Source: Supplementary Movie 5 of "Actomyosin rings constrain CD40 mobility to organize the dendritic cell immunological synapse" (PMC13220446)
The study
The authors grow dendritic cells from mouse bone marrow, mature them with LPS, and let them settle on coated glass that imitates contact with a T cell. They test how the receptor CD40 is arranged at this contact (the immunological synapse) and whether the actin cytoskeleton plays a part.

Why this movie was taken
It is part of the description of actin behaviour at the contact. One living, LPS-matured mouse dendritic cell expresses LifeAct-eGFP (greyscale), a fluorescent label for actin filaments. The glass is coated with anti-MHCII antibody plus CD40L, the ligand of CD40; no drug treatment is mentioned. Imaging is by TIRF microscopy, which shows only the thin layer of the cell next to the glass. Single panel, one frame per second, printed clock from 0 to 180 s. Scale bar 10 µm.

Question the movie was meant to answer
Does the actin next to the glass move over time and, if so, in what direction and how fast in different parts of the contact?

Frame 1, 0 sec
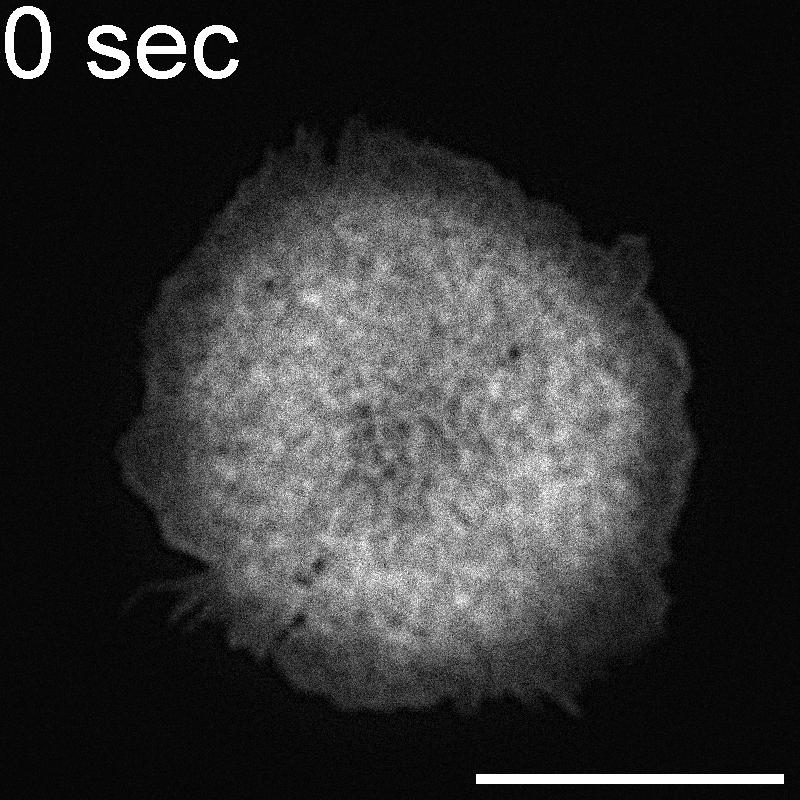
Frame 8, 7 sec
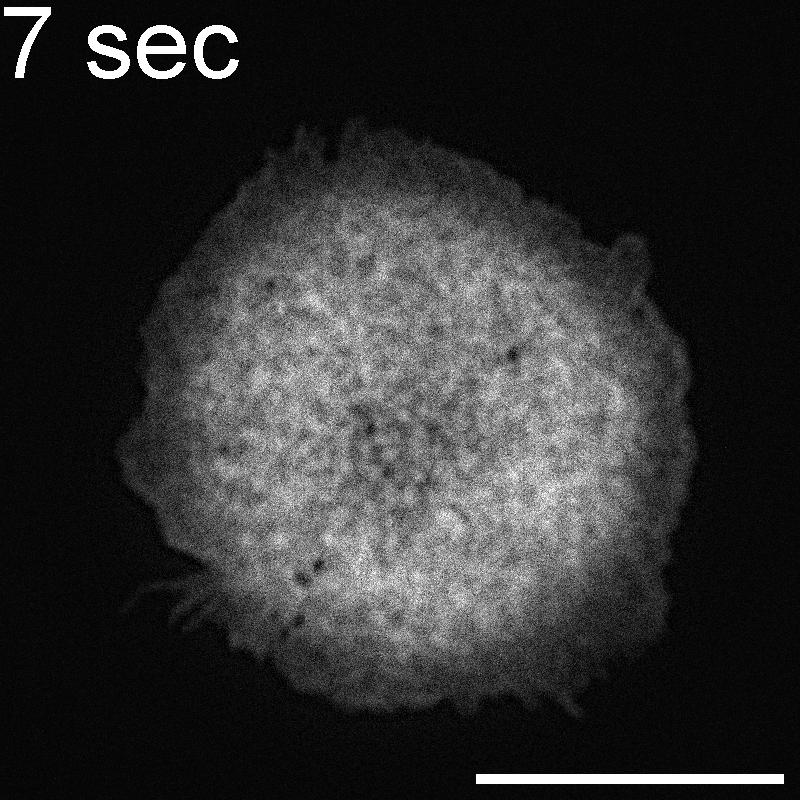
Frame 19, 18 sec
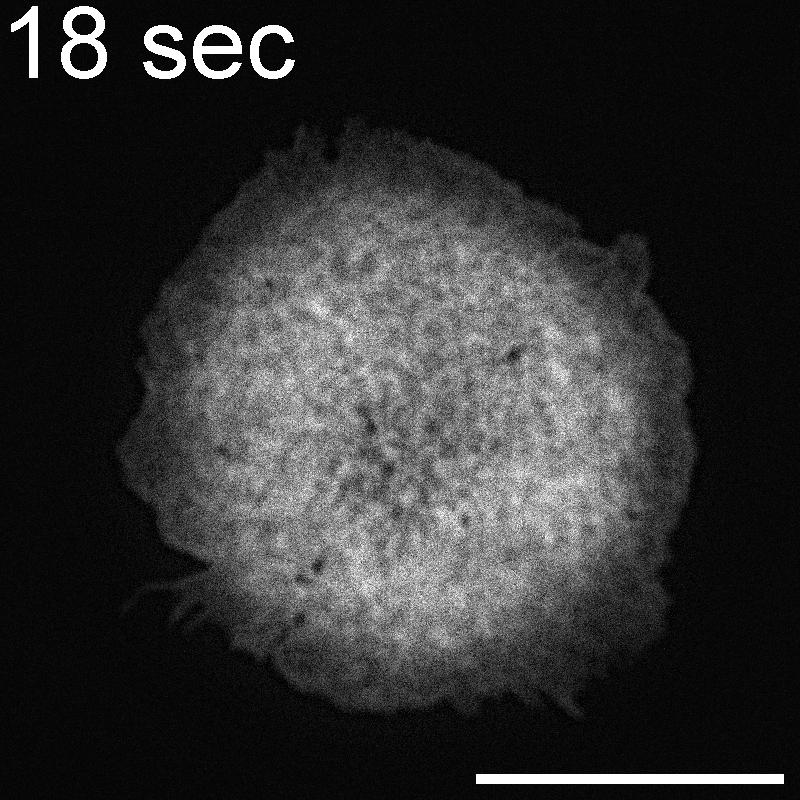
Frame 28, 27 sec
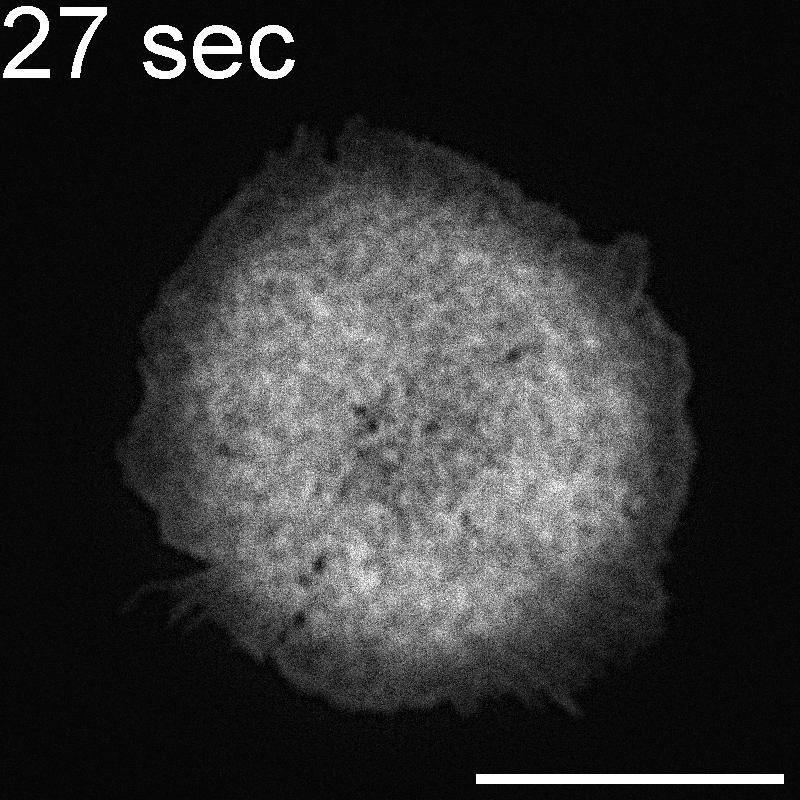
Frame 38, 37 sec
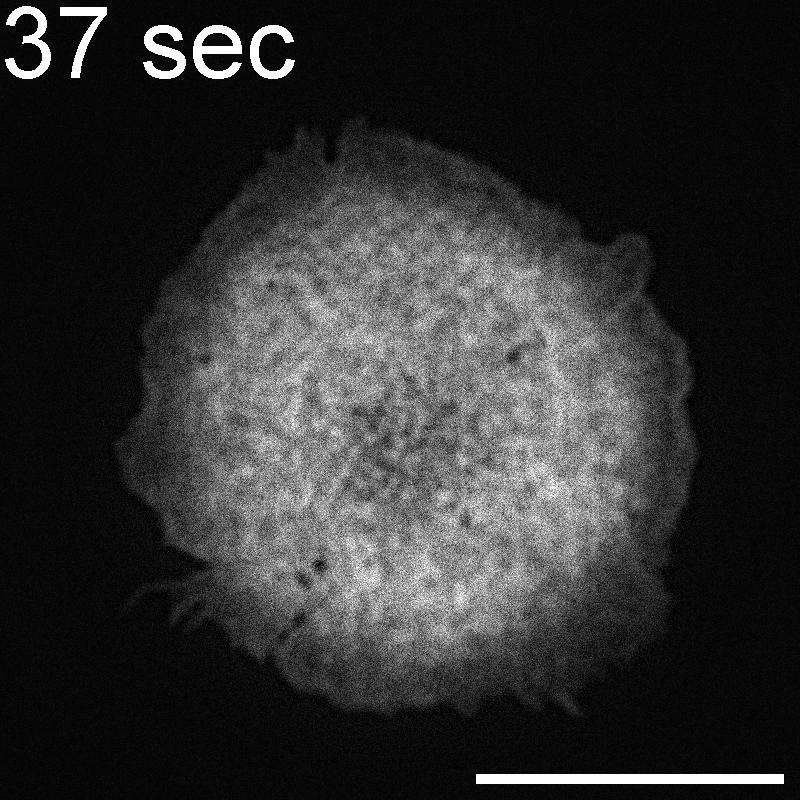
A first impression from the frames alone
A long-lived actin-poor pit is born where a bright actin patch has just faded. Seen: a bright curved actin patch is distinct at about 5 to 10 s, edges slightly inward, and fades by 12 to 13 s. By 14 to 18 s a dark pit lies at almost the same place. That pit recurs at a fixed site, with brief fillings, until about 164 s. This is the only anchored hole whose birth is visible, and an actin burst precedes it. Established: actin bursts accompany endocytosis and some vesicle fusion in other cells, and an organelle or vesicle at the cortex can exclude actin. Inference: the pit may be a membrane event such as uptake, fusion or vesicle docking, possibly of ligand-engaged CD40 or MHCII, rather than random thinning of the mesh. One event cannot exclude coincidence.

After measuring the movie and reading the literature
Lasting actin hole is real; "burst birth" fails
A small actin-poor spot does stay at one place under one dendritic cell for nearly three minutes, but that place was already dark before the neighbouring bright actin patch appeared, and in the same cell only 6 of 53 newly deepening spots followed such a patch, which is what chance gives.

What cannot be tested comes first: no movie here labels membrane, vesicles or CD40 together with actin, so a link to uptake or fusion cannot be examined, and no other movie shows live actin. Everything below concerns one cell.

The first reader saw a bright actin patch fade and a dark pit take its place. The pit is real. It sits about 2.8 µm from the centre of the contact, stays at one place for most of the film, and is one of 7 dark spots in the ring that remain far below the rest over three minutes. It deepens from about 13 to 17 s and weakens briefly near 102 s, while overall brightness is steady. Some persistence is ordinary, because the mesh pattern itself is partly static; what stands out is the depth.

The birth story fails. Before the patch is distinct, the spot is already among the darkest 1% of the ring. It looks first like a short dark slit and then like the dark rim of the patch. It is about 22% below its surroundings at the start and about 37% below from 17 s. The patch peak lies 0.73 µm closer to the centre and is almost as bright at 18-22 s as at 8 s. An existing dip deepened beside a patch that was still there.

The reader's own test was whether such bursts usually come before holes. In the ring, 6 of 53 deepening spots had an equally bright patch nearby just before, against 9.6% expected by chance and 6 of 57 with the film reversed. From the other side, 15 of 81 patches were followed by a new pit, against 11 of 86 reversed (p=0.39). This is more than the 9% at random sites but close to the 16% at the same sites at random times. Pits and patches share places without a detectable order. A weak link could be missed, and many counted spots are shallower than this pit.

What anchors the spot is untested: an organelle, an obstacle in the inward flow, or membrane off the glass would look alike. An inward slit sometimes trails it, but only some of the fixed spots share this.

The paper's live actin figure, which appears to show this cell, does not mark the spot, and the other actin panels and passages viewed do not discuss such holes. Stochastic actin clearances are established in live NK synapses (PMC5835143). What remains is a small dendritic cell example of that known kind.

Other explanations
1. Membrane event (uptake, fusion, docking) accompanied by an actin burst: about 4%. For: order of patch maximum then deepening in this 1 case. Against: dark beforehand, burst offset and not yet over, 6 of 53 equals chance. The decisive test (membrane, clathrin/dynamin, pH or CD40 label with LifeAct) cannot be run here.

2. Anchored obstacle with an inward actin-poor wake: about 25% as the nature of the site. For: inward slit at 0 and about 100 s; inward ray darkest of 8 for 2 of 7 fixed spots and second darkest for 2 more. Against: not for 3 of 7; random dark spots also favour inward (58 of 294, 37 expected); the paper gives about 3 nm/s central flow.

3. Organelle or vesicle excluding actin, no birth event: about 35% as the nature of the site; no label, untested.

4. Dust, sensor or coating defect, or local non-attachment: about 15%. For: fixed position, partly static texture. Against a purely static defect: contrast ranges from -0.14 to -0.43. Non-attachment is not excluded.

5. Noise, focus or bleaching: under 3%.
Remaining share for 2-4: static thin mesh of unknown cause.

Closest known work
Nearest, opened: PMC5835143. Live LifeAct TIRF-SIM/STED of NK synapses: clearances appear and disappear stochastically by filament displacement, independently of granule position; foci have limited mobility. Same: actin-poor spots in a synaptic mesh. Different: NK cells, super-resolution, mostly short-lived clearances. Left as new: only that, in 1 dendritic cell, 7 deep dark spots stay fixed over a 3 min TIRF film; their cause is unknown.
PMC8366227 (opened): review of dendritic cell synapse actin; no such holes in the passages read.
Abstracts only: PMC3172219 and PMC3172191 (granules at low-density actin in NK cells), PMC5404712 (WASp at the dendritic cell synapse), PMC2912367 (obstacles altering T cell flow).

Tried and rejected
Drift, brightness change, repeated frames: none. First population script gave no output; rerun at half size.
Results that leaned the first reader's way and how they fared: pits after patches 33/88 (38%) against 20% at random sites, but this included permanent holes; with new pits only it is 15/81 against 11/86 reversed, p=0.39. Prior nearby maximum at mean percentile 0.62 for 81 deepenings, but these included the high-contrast centre against a ring null; with a matched ring null it is 0.55, and 0.51 reversed.
Results against my reading: 15/81 exceeds 9% at random ring sites; texture is partly static; wake test inconclusive. Correction to my first draft: the pit is the fourth deepest fixed spot in the ring, not uniquely the lowest.
Actin at the site itself before deepening is not raised (median -0.01 against 0.04), but the selection rule biases this.

